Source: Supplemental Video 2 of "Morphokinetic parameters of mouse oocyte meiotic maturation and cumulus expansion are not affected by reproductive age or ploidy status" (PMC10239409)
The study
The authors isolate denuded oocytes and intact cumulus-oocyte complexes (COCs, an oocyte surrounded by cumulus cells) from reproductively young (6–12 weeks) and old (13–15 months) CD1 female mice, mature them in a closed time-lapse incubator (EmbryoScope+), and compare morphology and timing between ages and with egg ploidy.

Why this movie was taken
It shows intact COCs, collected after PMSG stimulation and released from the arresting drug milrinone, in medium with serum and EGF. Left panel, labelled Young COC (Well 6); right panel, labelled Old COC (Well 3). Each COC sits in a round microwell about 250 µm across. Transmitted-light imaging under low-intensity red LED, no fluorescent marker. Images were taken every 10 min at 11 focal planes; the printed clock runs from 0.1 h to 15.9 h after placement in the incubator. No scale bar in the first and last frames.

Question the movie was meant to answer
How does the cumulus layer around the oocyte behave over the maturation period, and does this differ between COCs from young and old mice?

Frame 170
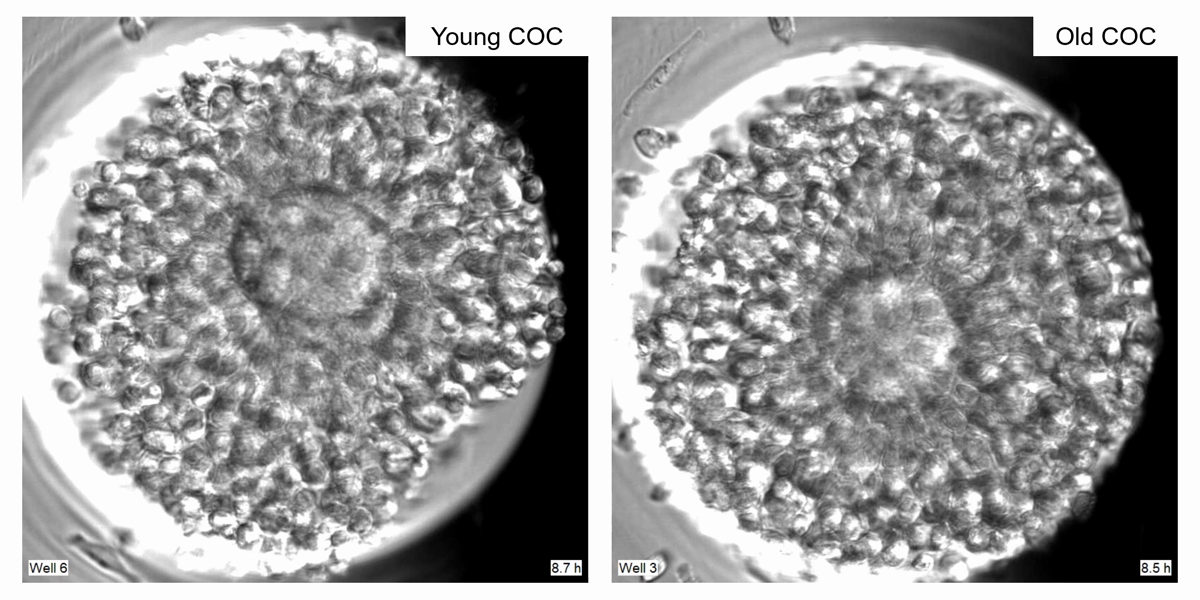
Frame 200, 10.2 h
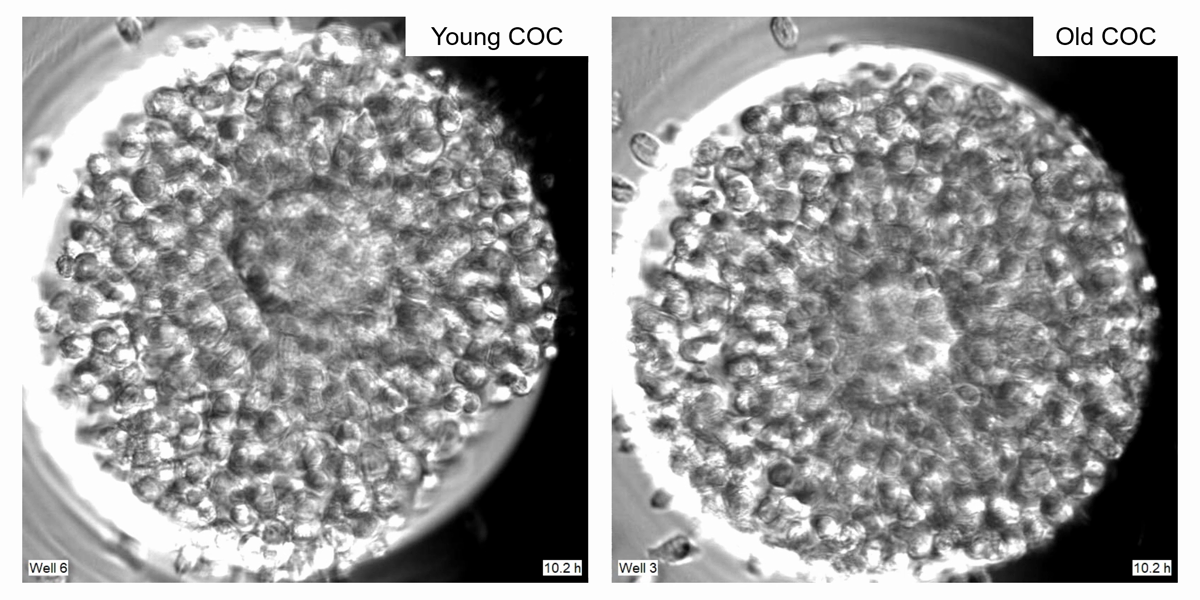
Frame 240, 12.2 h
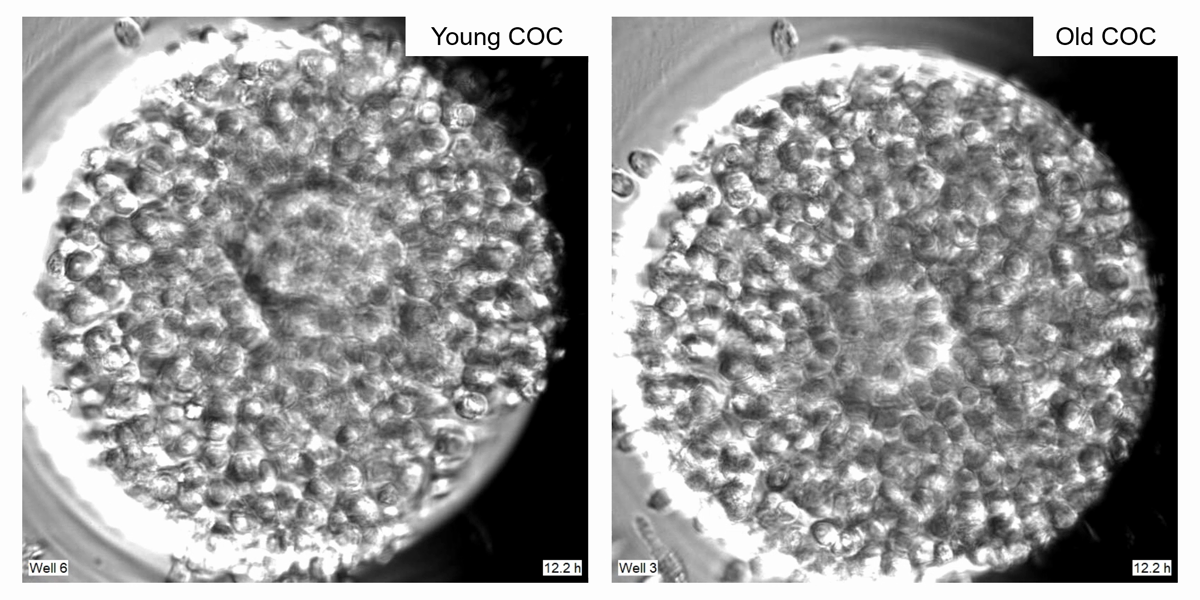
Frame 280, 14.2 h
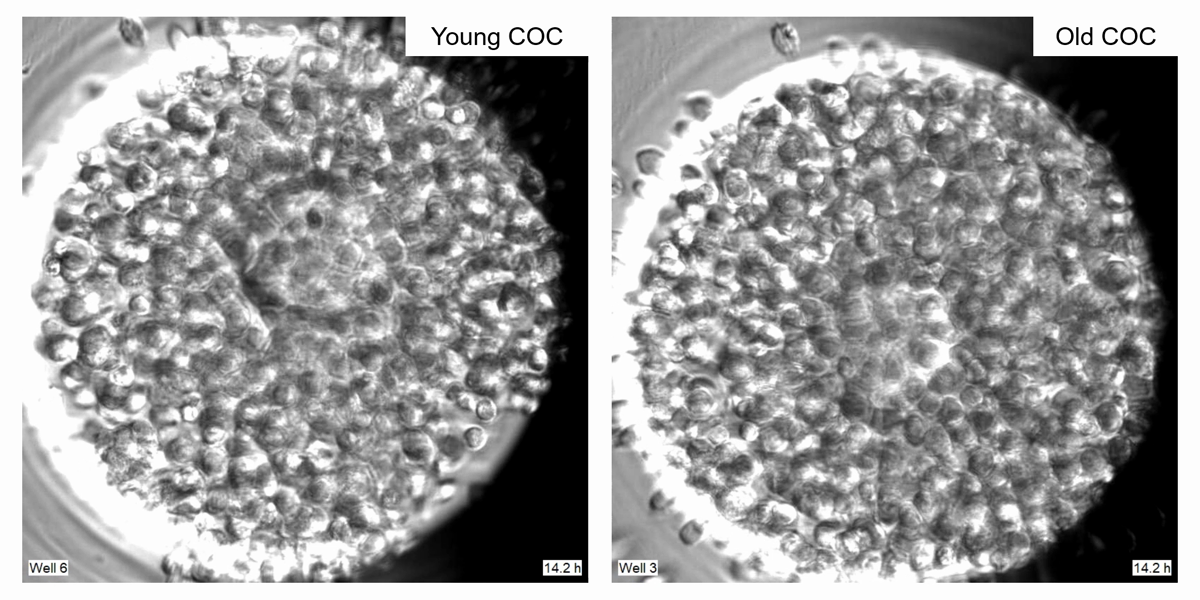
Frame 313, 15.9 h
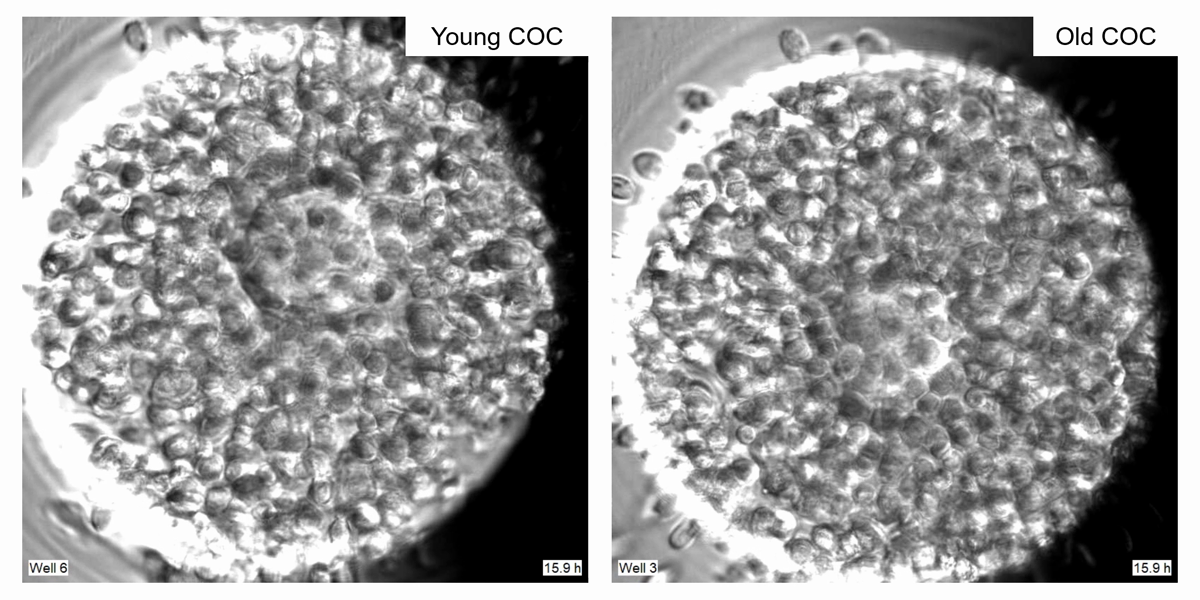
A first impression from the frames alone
A straight, persistent border forms beside the young oocyte while the surrounding cumulus disperses. Seen: after about 9.4–10 h a nearly straight line, several cell diameters long, runs along one side of the young oocyte and stays there for about 6 h, dimming only near the end. Surrounding cells bead apart, and the old complex shows no equivalent. A freely swelling matrix around a sphere should give curved or irregular borders. Inference: a coherent corona sheet may have lifted off the zona in one piece, the matrix may have a cleft there, or one patch of corona may stay adherent while its neighbours let go. Local, all-or-none release would differ from gradual retraction of projections around the whole oocyte. A fold or a layer lying at another height could draw the same line.

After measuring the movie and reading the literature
Straight cumulus edge after an egg's sudden shift
In one young mouse egg surrounded by helper cells, the egg's outline changed within a single roughly ten-minute interval at about 8.4 hours while the more distant helper cells stayed put, and a nearly straight, stationary edge remained beside it for the other 7 hours.

What could not be tested comes first. Only one of eleven focal planes is shown, nothing is labelled, and there is one complex per age. The movie therefore cannot say whether the line is a gap, a lifted sheet of corona cells, or an existing cell face that came into view.

As cumulus cells expand, projections that tie them to the oocyte are lost (known). The first reader saw a straight border beside the young oocyte. It is real. A straight-edge filter places its maximum there in 41 of 41 distinct images from frame 167 and in 0 of 10 before. The edge is roughly 50 µm long, deviates by 1.2 px or less in 30 of 32 images after frame 200, and stays in place for 7 h without dimming. The one old complex has no stable equivalent. Against this, the early signal is weak: up to frame 185 its strength lies within background, and it clears all background only from frame 189, about 9.5 h. The reader's timing is thus right for when the line is obvious.

The first trace coincides with an abrupt event, between frames 166 and 167, about 8.4 h. The oocyte's outline changes; the fitted disc shifts by about 15 px in each axis and shrinks. Image correlation falls in a ring around the oocyte and in the nearest 25 px or so of cells, but not farther out, and the well rim does not move. A whole-image change at frame 93 looks different by the same measure. So a general refocus is unlikely. The edge is at first slightly cupped (about 4 px) and flattens over the next 1-2 h, a small change that depends on the span fitted.

The best reading, at about 65%, is a local shift, roll or rise of the oocyte against its cumulus. That the corona truly let go is less sure, about 30%, because unmasking of an existing face predicts nearly the same picture. The lens-shaped body on that side hardly moves, which counts against a simple sideways slip. It resembles polar bodies in the denuded-oocyte movie and appears earlier, but cause is untested.

The source paper measures radial expansion only; its text, Fig. 3a and 3b, Fig. 6 and Supplementary Fig. 3 show no such edge or jump. The nearest paper opened, PMC9562117, links a change in mean expansion rate to polar-body extrusion; what remains new is one local event in one complex. The focal stacks of the 124 recorded complexes, if they were kept, could decide whether it is a gap and how often it happens.

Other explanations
1. Unmasking: the same cell face existed before and became visible when the oocyte moved out of the light path or the plane. Fits the single step; the later flattening is only about 4 px and depends on the span fitted, so it argues weakly against. About 30%. 
2. Whole-field refocus or stage step: against, outer cumulus correlation 0.76 and 0.86 beyond 25 px from the line, unchanged, and rim shift 0; a change at frame 93 shows what a global step looks like. About 7%. 
3. Late fold or cell cluster at another height: cannot be excluded without the stack. About 15%. 
4. Gradual peeling of a sheet as the sole cause: the edge is first found at one step, though its strength does grow for another hour or more (z 6 to 8.6). About 10%. 
5. Polar body or perivitelline bulge as the line itself: the lens precedes it and the line's lower end runs beyond the oocyte disc. About 5%. 
6. Scratch or fixed well mark: maximum at the line in 0 of 10 images before the step. Under 3%.

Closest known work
Nearest: PMC9562117 (opened, passages), same incubator, 168 COCs; expansion rate changes near polar-body extrusion, about 8.8 h. Same: system and timing. Differs: no local border or oocyte slip found in the passages read. Left as new: the description of one such event in one complex. 
PMC10239409 (source, opened): bulk radial expansion only. 
PMC10652338 (opened, passages): aged cumulus expansion, hyaluronan near the oocyte, blebbing cumulus cells; no such border in the passages. 
PMC4397614 (opened, passages): corona-to-oocyte distance in sections, smaller in O-glycan mutants; static. 
PMC5796229 (opened, passages): transzonal projections disappear as meiosis resumes, the known basis for weakened anchorage; no one-step local release. 
PMC6362238 (search listing only): 3-D structure of projections.

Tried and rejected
My earlier claim that the line stands out from frame 167 was too strong: until frame 185 its z overlaps background in both panels. The claim that it straightens over 1.5-2 h is kept only as a 4-px change, because its size depends on the span fitted. Tile shifts of up to 24 px at the oocyte ring are failed matches and not used. Circle radii after frame 167 are crude. Some old-panel images are exact repeats (correlation 1.00) and were left out of its step statistics. First filter and kymograph runs failed on three-channel frames and were rerun. Five literature searches on detachment, retraction or displacement found no matching event; titles and abstracts of open papers only. No age comparison is possible from one complex per age.

